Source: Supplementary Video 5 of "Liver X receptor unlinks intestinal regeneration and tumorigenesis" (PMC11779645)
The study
The authors use mice and organoids to test what the nuclear receptor LXR, a regulator of cholesterol homeostasis, does in the intestinal epithelium after damage and in tumour models. GW3965 is a synthetic LXR agonist.

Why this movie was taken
It is the drug-treated half of a replating test on colon cells; Supplementary Video 4 is the vehicle (DMSO) control. Primary colon organoids from wild-type C57BL/6 mice were grown with 1 µM GW3965, digested to single cells, and 10,000 live cells were seeded in a 20 µl Matrigel dome in a 48-well plate, again with GW3965. Medium was WENR (with a WNT surrogate) for the first 3 days, then ENR without it. Single panel, bright-field, Incucyte live imaging; no fluorescent marker. One image every 4 h for 6 days; the clock at lower right gives days, hours and minutes. Scale bar 1.70 mm; field 7.23 x 5.65 mm.

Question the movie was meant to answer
What do single colon cells replated in the presence of GW3965 do over 6 days: do they form organoids, how many, and how does the area these cover change with time?

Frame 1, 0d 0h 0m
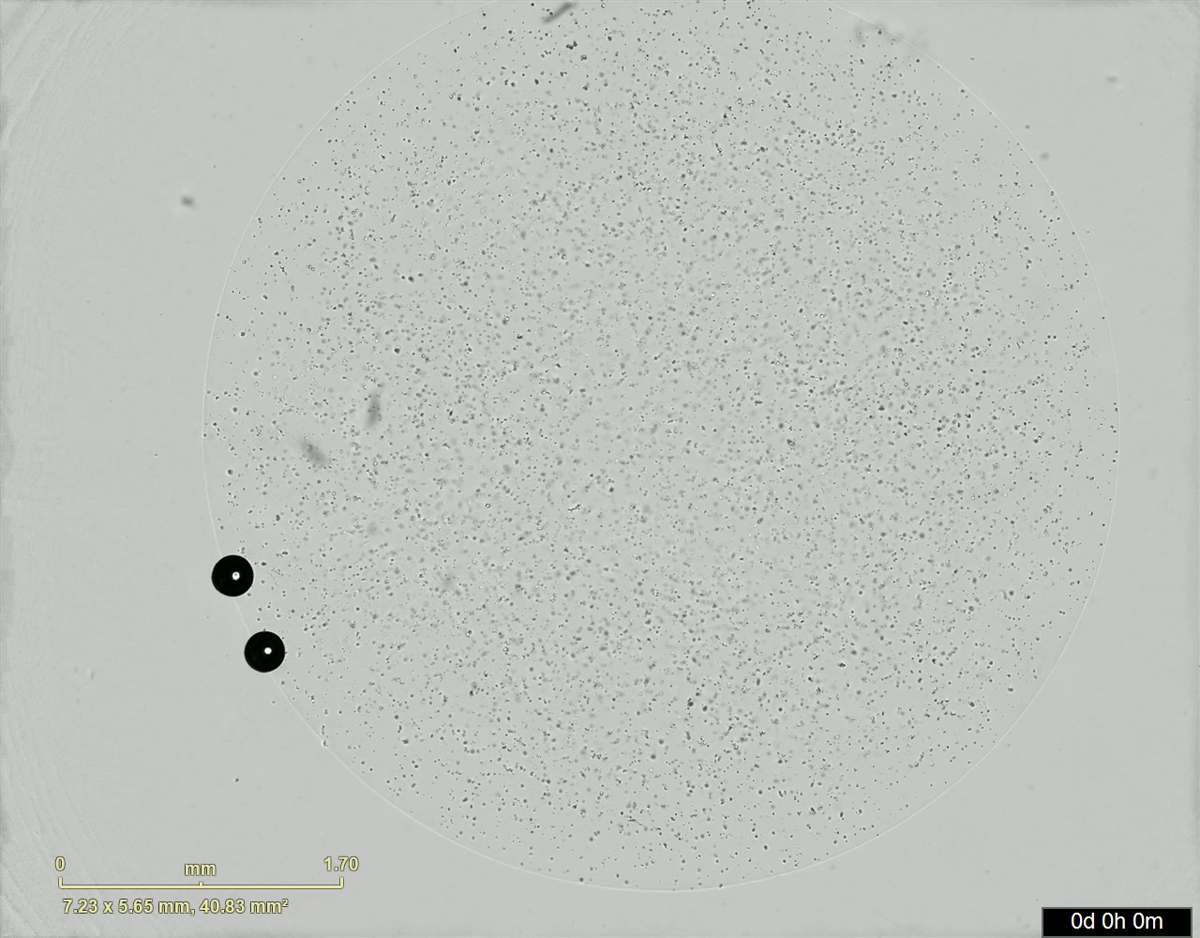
Mouse colon epithelial cells have been stripped of their neighbours and basement membrane and must now rebuild an epithelium from single cells. In the intact crypt, stem cells at the base divide under WNT and R-spondin signals, while their progeny differentiate as they move away. In culture, the laminin-rich Matrigel stands in for the basement membrane, and EGF, Noggin and R-spondin with added WNT support stem and progenitor growth. A cell that survives detachment and keeps this capacity can divide, polarize and enclose a lumen; differentiated or damaged cells usually die. Replating therefore tests survival and regenerative capacity together, and later growth in area reflects both division and lumen swelling. GW3965 activates LXR, which works with RXR to switch on genes for cholesterol efflux and lipid synthesis; these cells met the drug before dissociation and still have it, so it could act at any of these steps.

At time zero the cells are small, roughly cell-sized bodies scattered through a dome about 5.5 mm wide, some blurred because they lie at other depths. A few sit in pairs or small clumps, so not every later organoid need be clonal. No cell has yet formed a visible cyst or lumen, and bright-field cannot show which cells are stem cells or will survive.

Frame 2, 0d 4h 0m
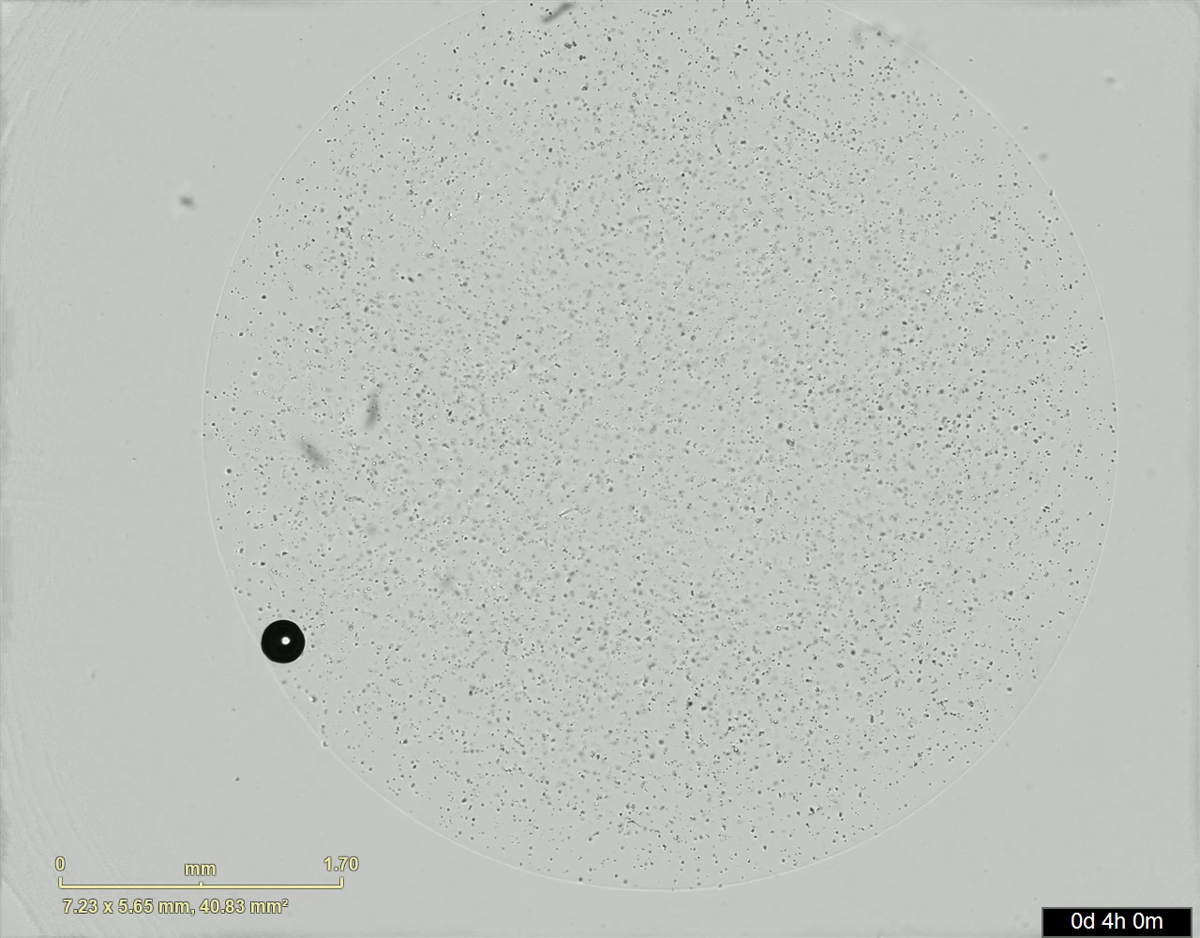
The colon cells have not visibly begun to rebuild an epithelium: after 4 h they are still small, separate bodies, spread through the dome much as they were at seeding, with no clear cyst or lumen. Their largely unchanged pattern shows that the set Matrigel is holding them in place, so an organoid that appears later can probably be traced back to a founding cell or small clump at that spot.

A lag is expected, because 4 h is shorter than a typical cycle of a dividing intestinal epithelial cell. Survivors are probably re-engaging integrins with laminin and restoring the surface proteins and junctions lost in digestion, while others may already be committed to anoikis, the death that follows detachment. Bright-field at this scale cannot separate these fates, since a dying cell can stay in the gel as a similar dark body. Nothing yet shows an effect of GW3965.

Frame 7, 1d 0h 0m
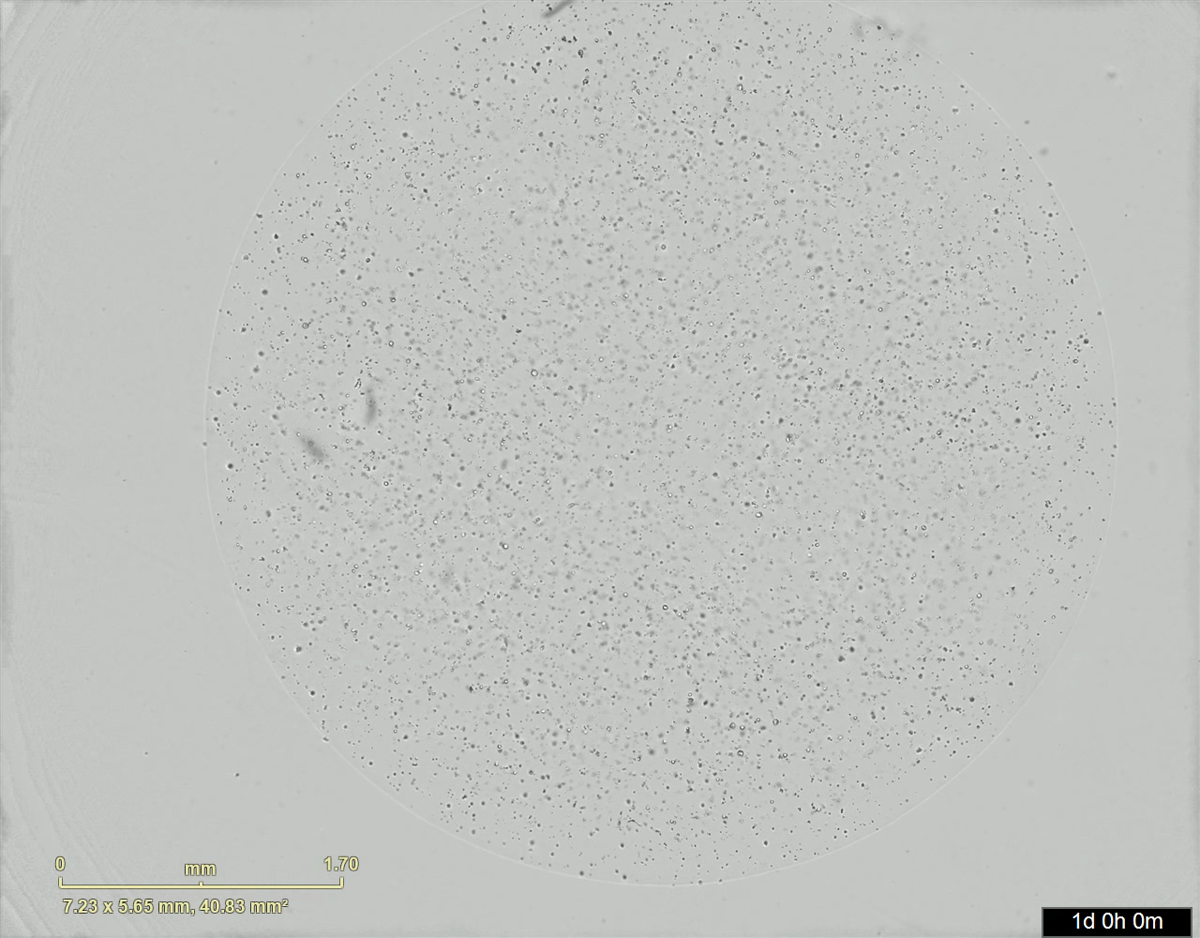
A minority of the colon cells have probably begun the switch from isolated survivor to small epithelial cyst. Scattered among the unchanged dark specks, some bodies are now slightly larger and rounder, with a pale centre and a crisp rim, roughly 30-40 µm across. The first become discernible around 12-16 h and more stand out by one day, without any sudden wave.

That size is larger than a typical dissociated colon cell and would fit a few cells enclosing an early lumen, where ions and water secreted apically can widen the cyst before many divisions have occurred. A single swollen cell, or a focus effect at its depth, could look similar, so continued growth is the test.

Most bodies stay small and in place, so they may be dormant, slow or dead; dead cells trapped in Matrigel would remain visible. The responders are spread through the dome, which suggests differences between cells rather than a local culture condition. Without the control, none of this can be credited to GW3965.

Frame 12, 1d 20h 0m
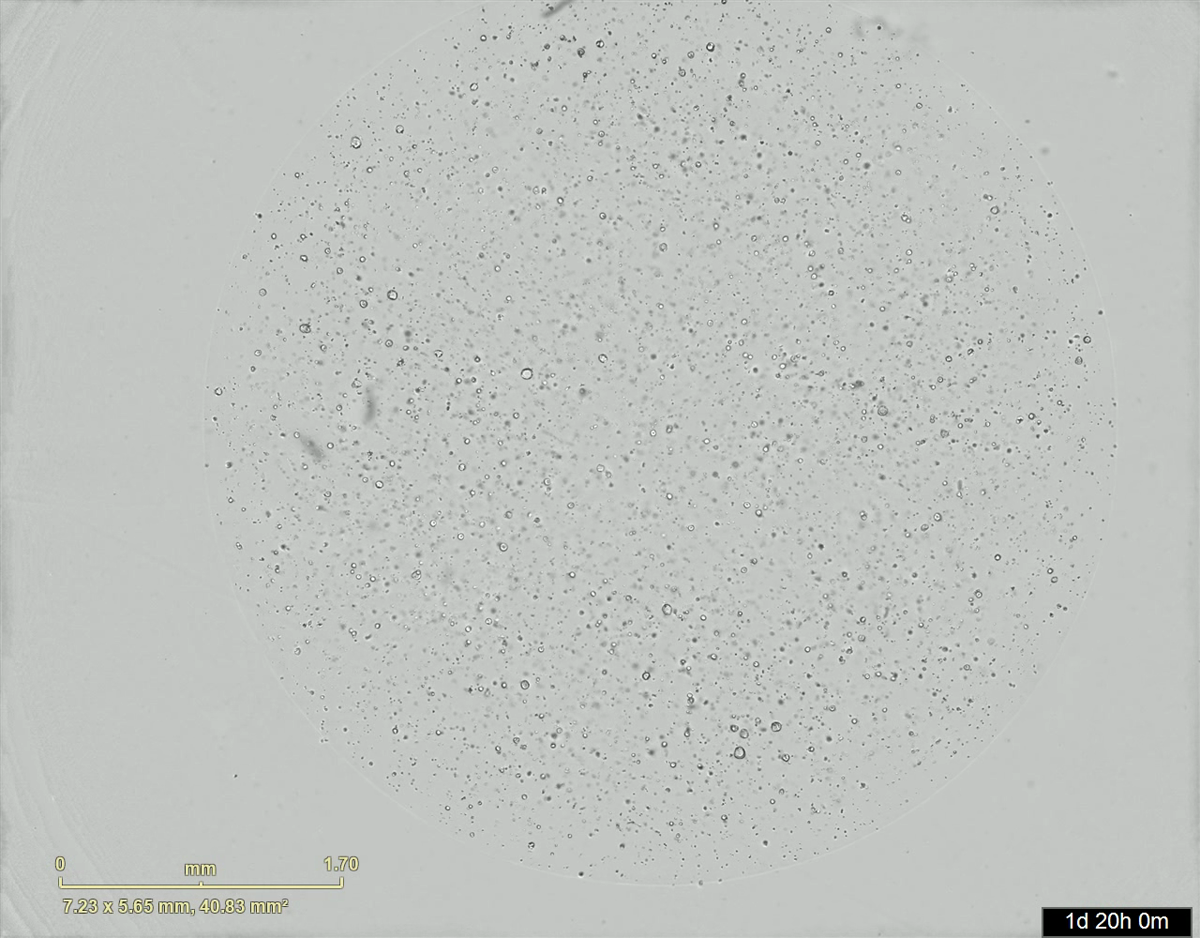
The early bodies have passed the test of continued growth: many are now small, hollow epithelial cysts. The crisp-rimmed bodies enlarge steadily at the same sites, with no collapse evident, and the largest go from about 35 µm to roughly 60-70 µm across, too large for a single swollen cell. More founders across the dome become pale-centred spheres too, so the late starters are joining.

Doubling in diameter means about an eightfold rise in volume in 20 h, more than one or two divisions would give if cell size stayed constant. The surviving cells are therefore probably dividing while also pumping ions and water into a sealed lumen, which implies working tight junctions and apical-basal polarity. The smooth, round outline fits an undifferentiated, WNT-driven epithelium, since WNT is still supplied.

Sizes vary widely even between neighbours, suggesting differences in start time, growth rate or founder cell number. Many specks stay small, probably dead or arrested. How much GW3965 contributes still needs the control.

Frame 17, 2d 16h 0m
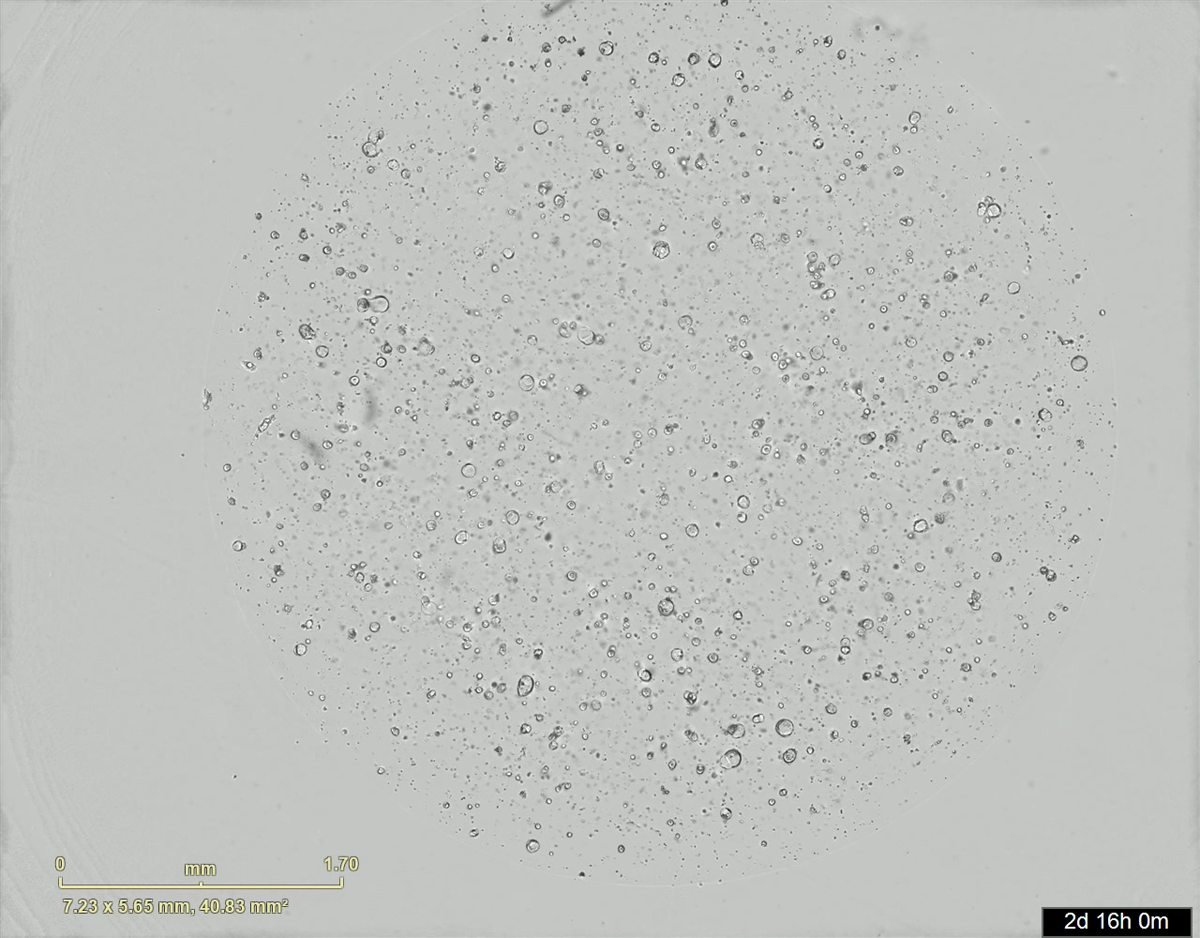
The colon epithelium is now expanding as a population of hollow cysts rather than a few early leaders. Across the dome, many more founders have become pale-centred spheres, and the largest cysts go from about 60-70 µm to roughly 100-110 µm by gradual enlargement, with no wave of collapse.

For a cyst wall one cell thick, that is about a 2.5-fold gain in surface, which one to two divisions over 20 h could supply. Lumen secretion and cell stretching probably contribute too, so area is not a cell count. Most cysts stay smooth and unbudded, as expected while WNT is still supplied. A few look darker inside, possibly from shed cells or a thicker wall.

The gel still holds most cysts within about 10 µm of their site, so founders remain traceable, but about one in ten moves more than 20 µm, perhaps pushed by swelling neighbours or sinking in softening gel. Some cysts now touch, which could lead to fusion, though none is clear. Many specks still do not grow.

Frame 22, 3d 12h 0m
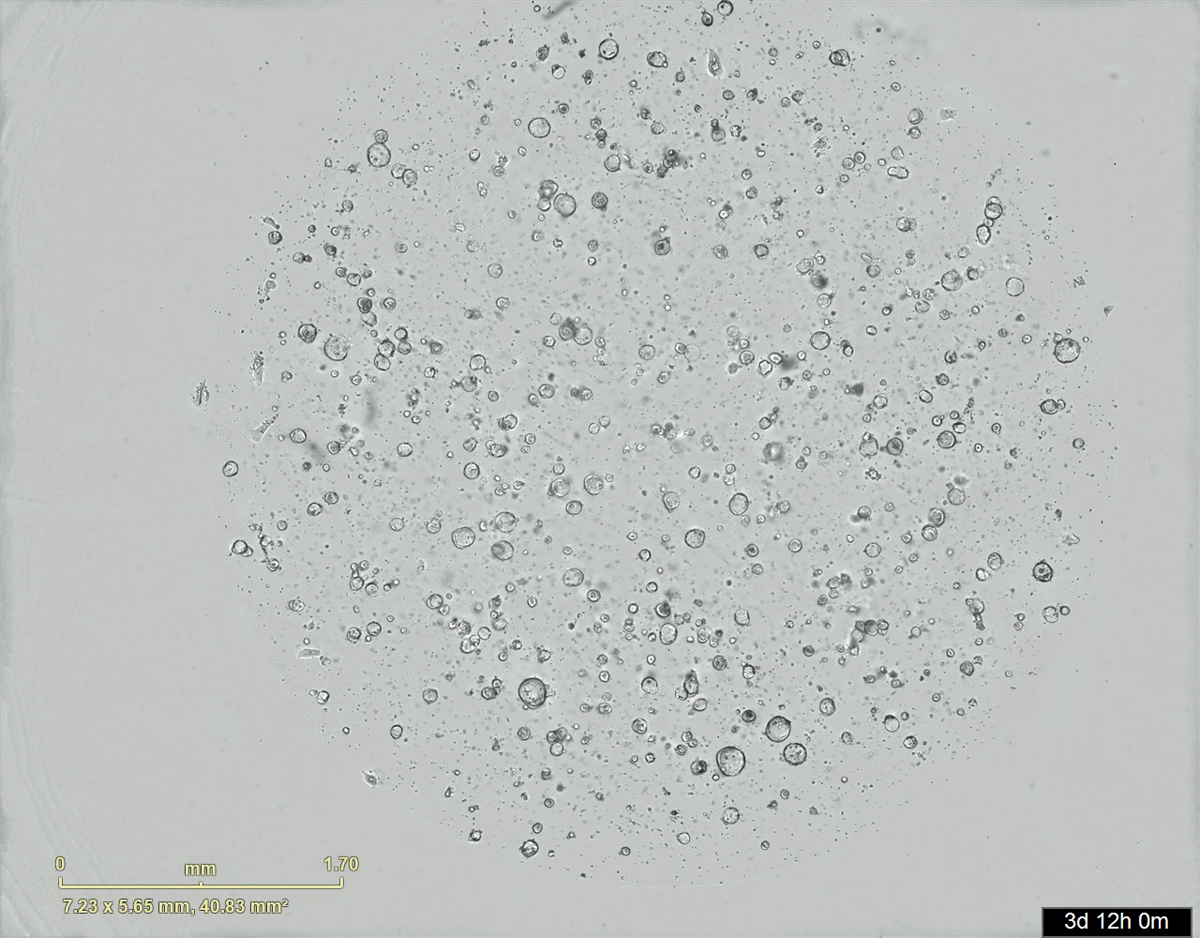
The colon cysts keep expanding through the planned removal of the WNT surrogate around day 3, but their lumens now begin to empty and refill. The biggest end near 170-180 µm, up from about 105 µm. One of them gets there unevenly: after reaching roughly 150 µm at 3d 0h, it drops to about 120 µm within 4 h and looks denser, then climbs to about 175 µm by 3d 12h. Another, of about 115 µm, falls to about 75 µm in the last 4 h. Loss within hours followed by refilling suggests that fluid escapes through a leaking wall and secretion restores it. In pancreas and bile-duct-tumour organoids, similar cycles are explained by osmotic pressure rupturing the wall when division lags behind secretion [PMC7903752]. The planned medium change could also have disturbed the cysts.

Most cysts still enlarge and stay smooth and unbudded; residual surrogate, or slow decay of WNT-driven transcription, could delay any response.

Epithelial shape can also fail and recover. One cyst of about 80 µm turns ragged by 3d 0h but is round again 4 h later, whereas a smaller one near the margin flattens into an angular patch by 3d 4h and stays flat. Such patches, a few already present earlier, are probably epithelium that has reached the plastic and spread.

Cysts crowd and touch more, and GW3965's contribution remains unresolved.

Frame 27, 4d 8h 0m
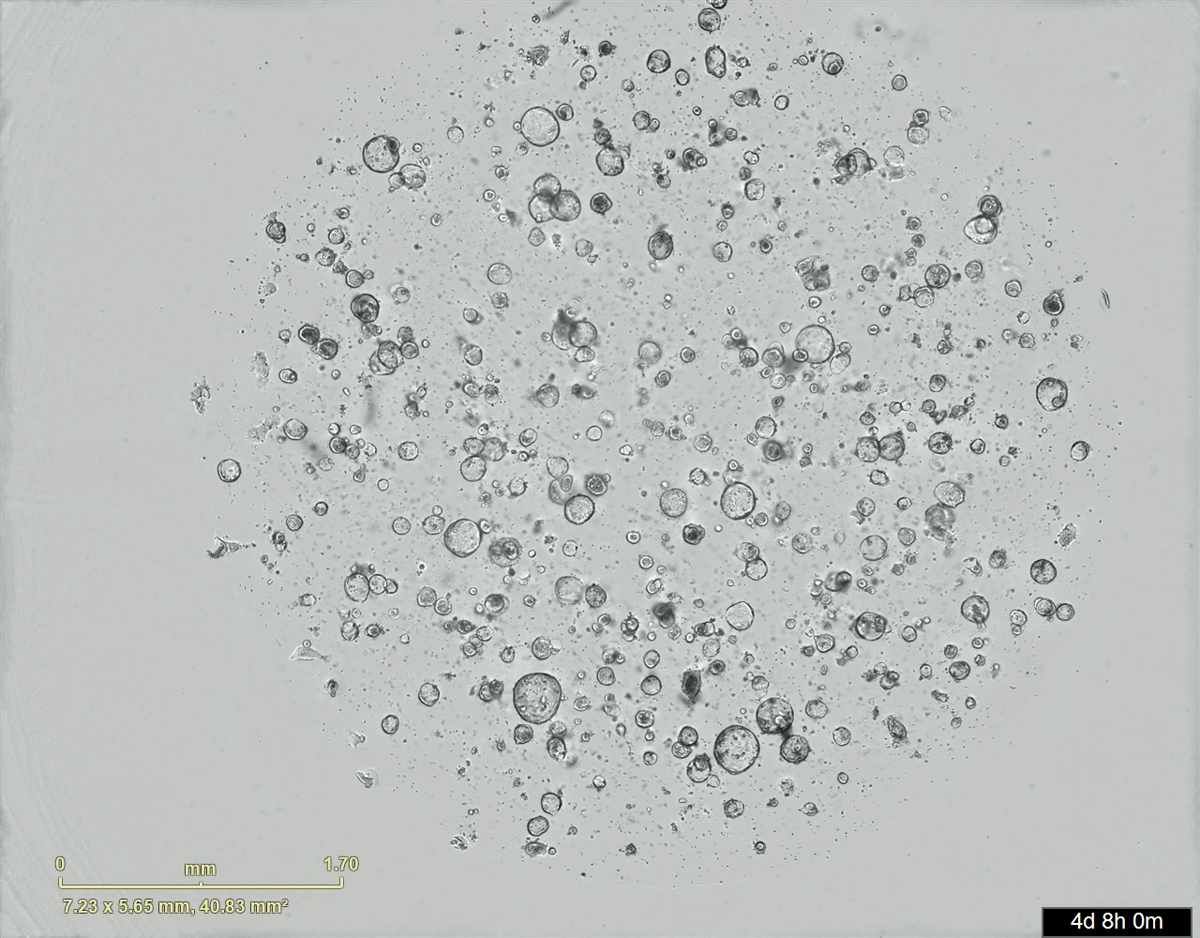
The colon cysts keep inflating more than a day after the planned WNT surrogate removal, but their fates are diverging. The largest goes from about 170 to 290 µm, and several pale, thin-walled cysts roughly double in diameter. That quadruples their surface in 20 h, probably faster than division alone could supply, so fluid secretion into the lumen and wall stretching likely contribute strongly.

Inflation is not one-way. One of the largest cysts shrinks and darkens at about 3d 20h, then re-expands to roughly 270 µm by 4d 8h, which fits a leak that reseals. Another large cyst near the margin shrinks and stays dense, and a third condenses into a dark, irregular body over the last 8 h, probably a collapsed lumen or dying epithelium.

More cysts now have dark contents or walls. In other colon cultures WNT withdrawal promotes differentiation, which could thicken walls and increase shedding, but bright-field cannot confirm this. Clear budding is absent, and crowded cysts overlap without definite fusion.

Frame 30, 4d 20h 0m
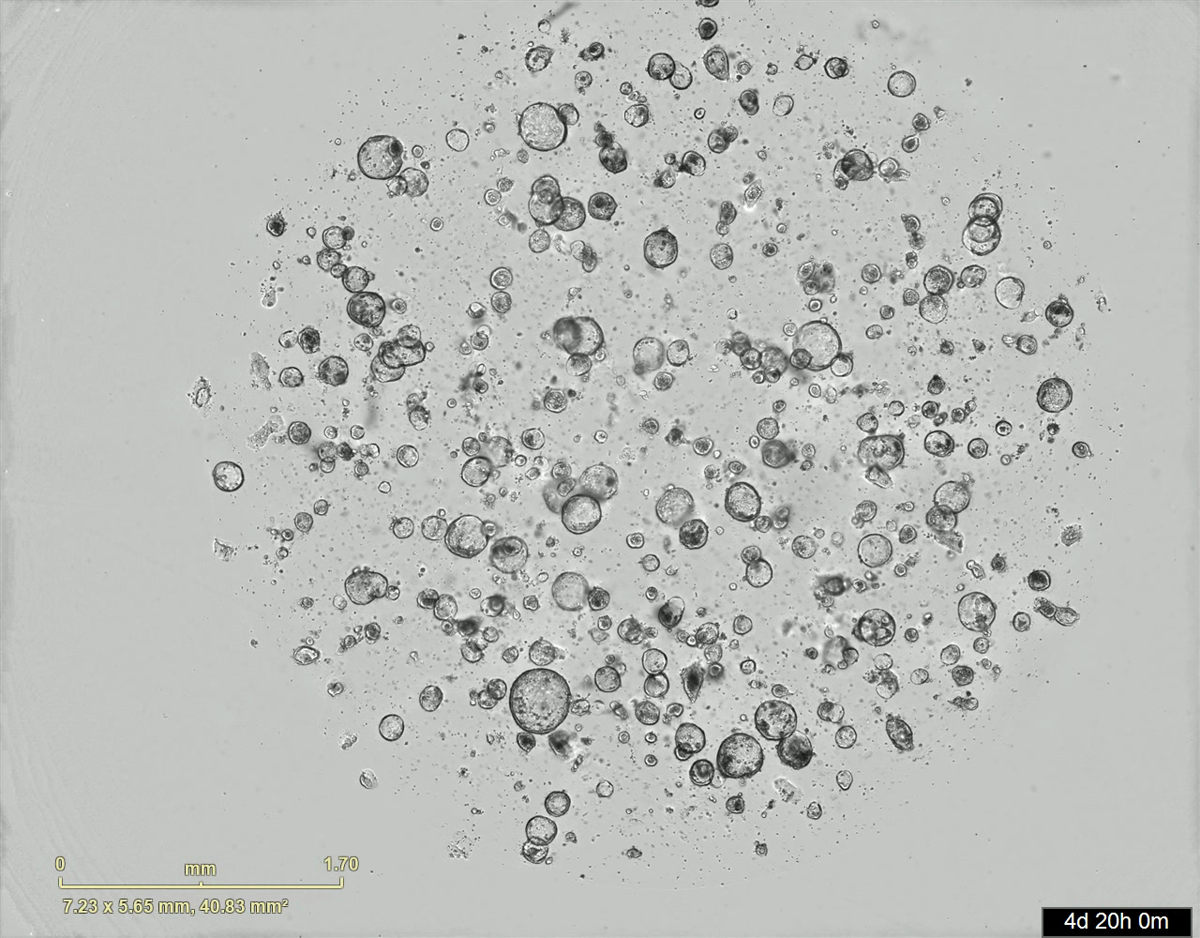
The colon cysts are now cycling between filling and emptying while the population keeps growing. The largest goes steadily from about 290 to 370 µm, roughly 1.6 times the surface in 12 h. Near it, the cyst that had refilled to about 270 µm, probably the same one as before, shrinks and darkens again by 4d 12h, then regains that size by 4d 16h to 20h. A mid-dome cyst shrinks by 4d 16h and partly re-expands. Fast loss and slower recovery fit a pressurized epithelium that leaks, reseals and resumes secretion. One pale cyst instead shrinks gradually, so recovery is not universal, and the condensed dark body does not reinflate.

Fusion now has a good candidate: two touching cysts share a flattened border at 4d 12h, and by 4d 16h a single oval outline has replaced them. Their lumens probably joined, so organoid number can fall without death.

Dark contents become commoner, probably shed or dying cells. Clear budding is still absent.

